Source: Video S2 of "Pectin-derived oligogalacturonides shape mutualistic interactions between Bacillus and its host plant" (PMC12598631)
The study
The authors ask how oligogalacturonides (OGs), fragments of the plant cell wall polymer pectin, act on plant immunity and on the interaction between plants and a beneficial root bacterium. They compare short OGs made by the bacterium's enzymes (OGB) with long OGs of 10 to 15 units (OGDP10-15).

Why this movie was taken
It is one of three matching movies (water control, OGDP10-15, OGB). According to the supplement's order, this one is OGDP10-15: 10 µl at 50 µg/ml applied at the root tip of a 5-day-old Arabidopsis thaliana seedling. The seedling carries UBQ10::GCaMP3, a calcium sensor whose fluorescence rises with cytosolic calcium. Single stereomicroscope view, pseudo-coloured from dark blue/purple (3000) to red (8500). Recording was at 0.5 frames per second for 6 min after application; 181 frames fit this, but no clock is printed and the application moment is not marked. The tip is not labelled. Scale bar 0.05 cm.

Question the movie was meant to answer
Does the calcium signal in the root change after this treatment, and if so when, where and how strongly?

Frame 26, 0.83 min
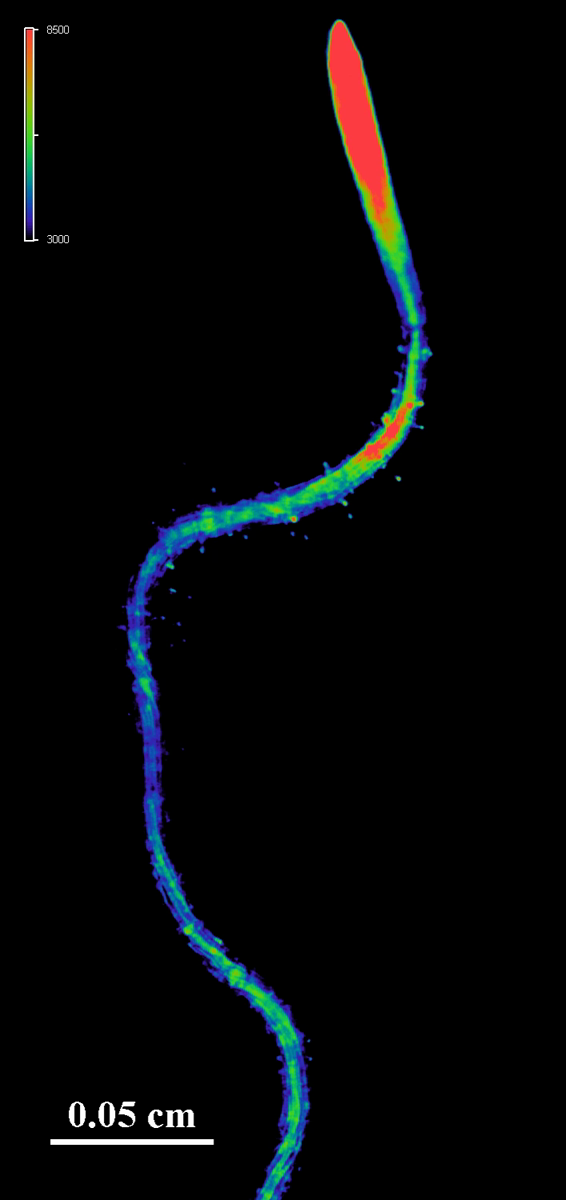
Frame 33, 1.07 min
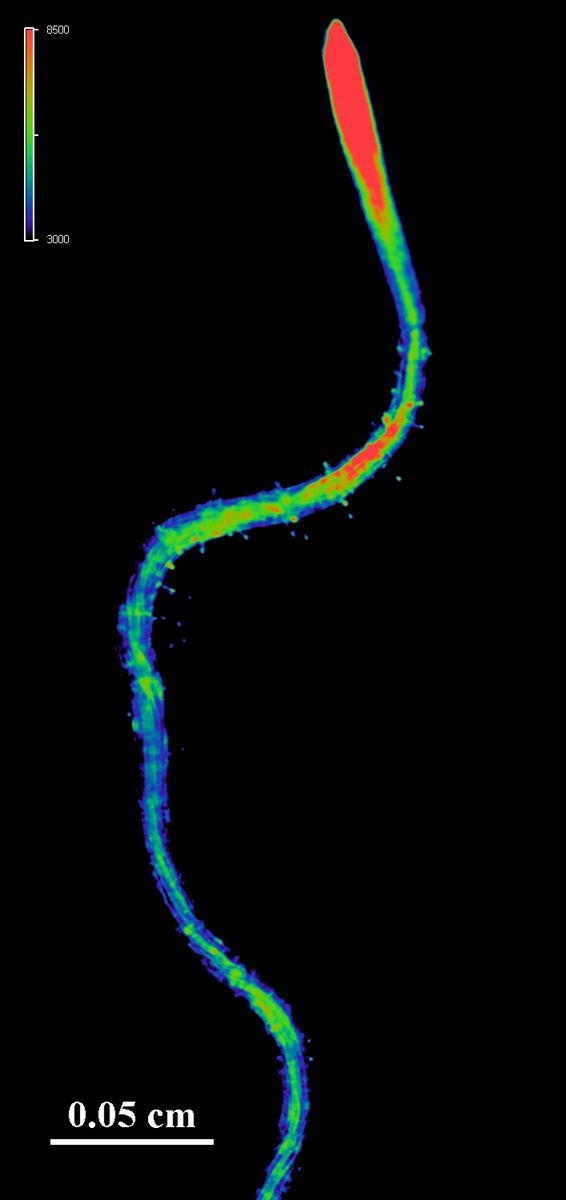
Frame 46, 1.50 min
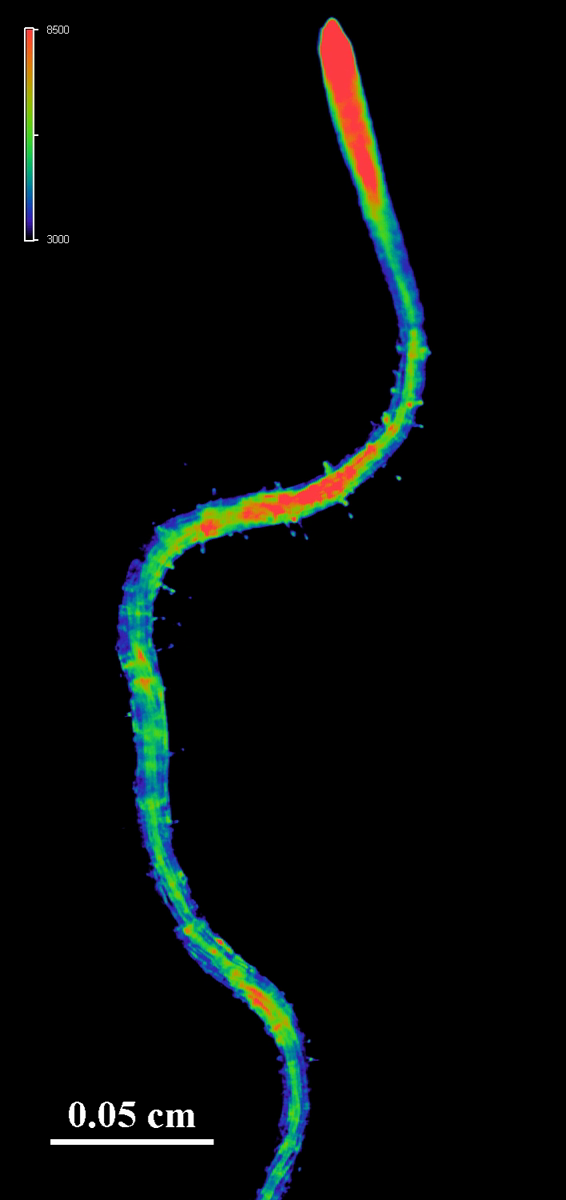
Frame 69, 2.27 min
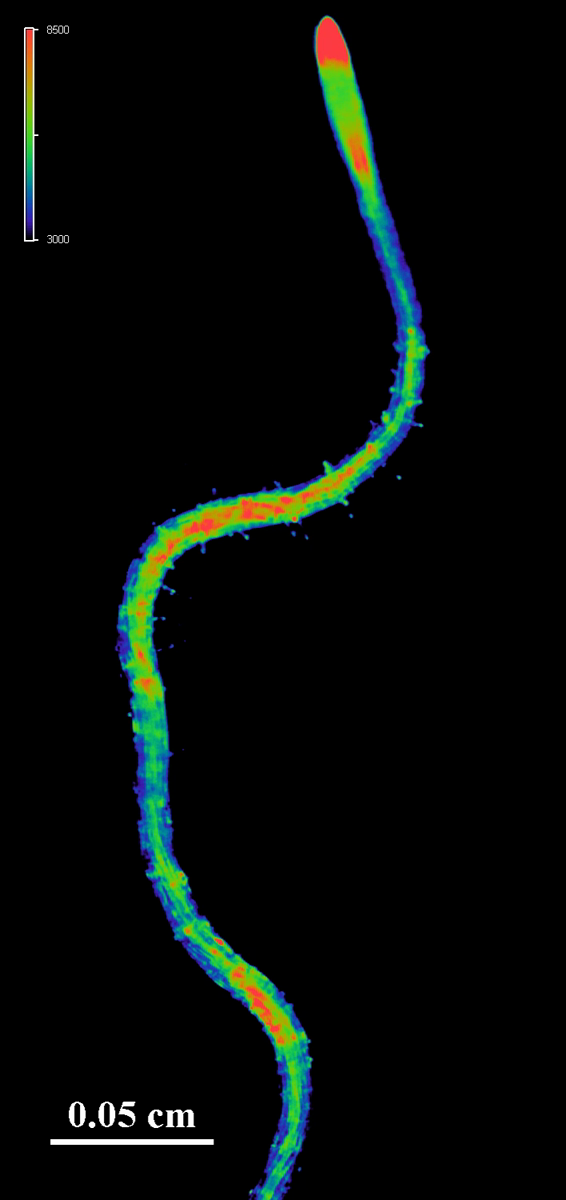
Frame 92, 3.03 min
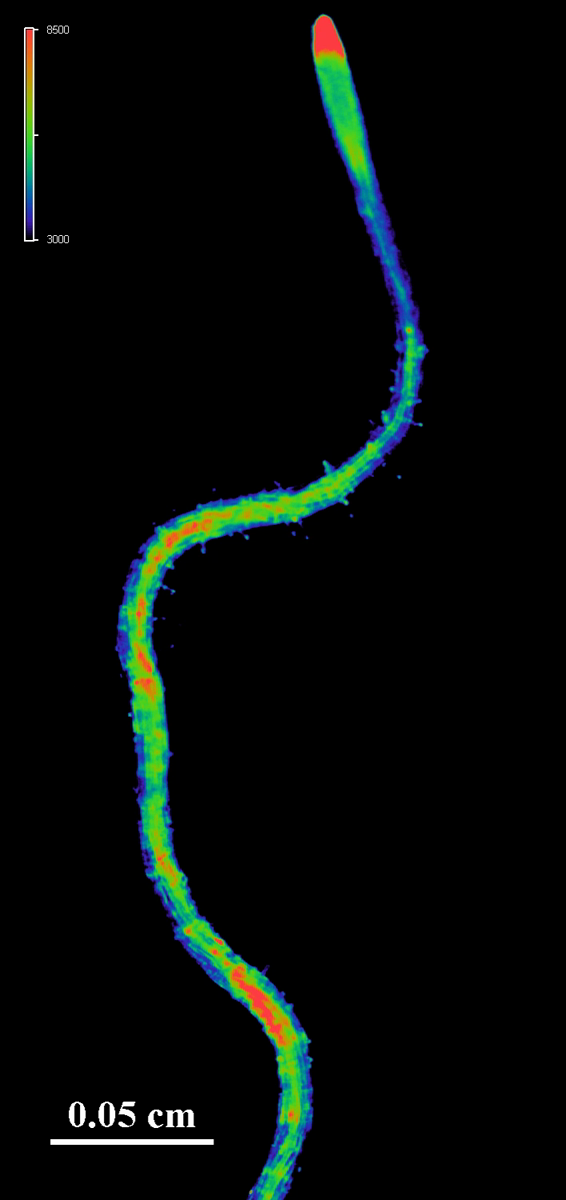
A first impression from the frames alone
The mature root may respond twice: a fast weak rise, then a slower larger one. The stretch beyond the first bend brightens by about 1.0-1.2 min, looks dimmer at about 1.5-2.3 min, then brightens again to a higher level at 2.4-3.3 min. The early rise goes with the fast front (roughly 30-50 µm/s in the notes). The later rise goes with the slow crest (about 12 µm/s). The notes treat onset and peak as one pulse with slow loading, but a dip between them would instead mean two separately propagated events. One possibility is a rapid hydraulic, electrical or surface-liquid trigger followed by a slower chemical or calcium-relay wave. The young root also rises twice, so a two-step response may be general along the organ. That the two rises are separate events is inference.

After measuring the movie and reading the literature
Mature root brightens twice after pectin fragments
In one Arabidopsis root given long pectin fragments at its tip, a half-millimetre stretch of older root shows a quick, nearly simultaneous calcium rise, a small real dip, and then a larger rise that arrives with a slow wave; whether these are two separate signals is untested.

A calcium rise can be one pulse that loads slowly, or two responses that overlap. The first reader suspected two in the mature root. In the only OGDP10-15 root available, the dip between them is real, but the claim of two propagated events is not established.

Replicate roots, raw intensities, mutants and a liquid barrier were not available. With colours turned back into numbers and the root straightened, four adjacent bins at 2.45-3.0 mm behind the tip peak at 1.4-1.5 min, fall by 10-15% of their rise, and climb to a higher peak at 2.7-3.3 min. Noise is about 1%. On midline signal alone three of these four still pass a 5% trough. Most pixels there show both peaks, and raw hue reverses too. Motion, saturation and gain do not explain it. Closer to the tip there is one peak or a shoulder.

The two maxima behave differently. The late one travels, about 15 µm/s in this stretch (1.14 min/mm, 0.75-1.57). The early one shows no measurable travel there (0.05 min/mm, -0.6 to 0.7), and tissue at 3.7 mm starts before 3.3 mm. Over a longer stretch its steepest rise gives 48 µm/s, so that figure should not be read as one clean front. The best reading is a near-synchronous early response, then arrival of a slow crest. A brief flash of about six spots at frames 19-21 comes 12-25 s earlier, suggesting a touch, wetting, hydraulic or electrical trigger. That link is untested, and similar spot events occur at other frames and in OGB.

Other movies narrow the claim. The contiguous small-then-large block appears in 0 of 2. Yet OGB has double maxima in 11 of 17 bins, mostly large then small, and water has a small early bump before its slow rise at 1.55-2.0 mm. Specificity to long OGs cannot be claimed.

The paper describes one transient and plots one averaged peak at 0.26 cm, inside the dip zone. That either argues against a common dip or hides it through averaging. Biphasic root signatures, touch-first responses and slow tip-started waves are known for ATP, solvent and osmotic stress. What remains new is a small one: this pairing for OGs at one mature position, in one root.

The decisive step is per-root kymographs of the authors' 10-12 replicates with their baseline, then tip dosing across an air gap.

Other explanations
(1) One trigger, biphasic local cell response whose second phase is later in older tissue, about 0.25. For: biphasic root signatures are common; double maxima also occur in OGB bins. Against: the late peak continues the slow crest traceable from 1.3 mm.
(2) Two tissues at different depths peaking at different times, about 0.1 alone, compatible with the main reading. One flank reaches 86% of its rise early, core and other flank 68%, but flanks are clipped at the display floor. Most single pixels hold both peaks, though each pixel sums depth.
(3) Focus, motion, gain or colour artefact, about 0.05; see artefact checks.
(4) Surface liquid reaching the mature root as trigger of the early rise, about 0.35 as trigger (overlaps the main reading). For: synchrony, out-of-order start at 3.7 mm. Against: a planar front explains onset no better than distance along the root (R2 0.64 versus 0.63); no meniscus visible, although the black display would hide one; no such rise in the one water root.

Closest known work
Nearest, opened: PMC10286661. eATP on Arabidopsis GCaMP3/aequorin roots: a touch peak, then two eATP peaks; an apical and a semi-autonomous sub-apical rise; apex-only dosing over an air gap still gives a rise at 2.5 mm. Same reporter, dosing site and ROI distance. Left as new: two maxima at one mature position after OGs, the first near-synchronous and the second travelling.

PMC6943698 (opened): biphasic ATP root signature and a wave across an air gap; control gave no GCaMP3 rise.
PMC9871814 (opened): tip NaCl/PEG waves moving at 4-14 µm/s, close to the slow crest; also secondary waves.
PMC7503278 (opened): biphasic and triphasic cell-type signatures; solvent alone raises calcium by touch or hypo-osmotic shock.
PMC12187931 (keyword search returned no match). PMC9586480 (abstract only).
No paper found with fast and slow OG components along a root; open-access abstracts only.

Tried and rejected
Saturation, motion, global gain and colour decoding as cause of the dip. A single early front from the tip: rejected by the 3.7 mm start and absent travel of the early peak. My own earlier claim that the trough clearly moves: dropped. A planar liquid front: not favoured, not excluded. A whole-root jolt at frame 19: not supported. Treatment specificity: not claimed, since isolated double maxima occur in OGB and small ones in water.

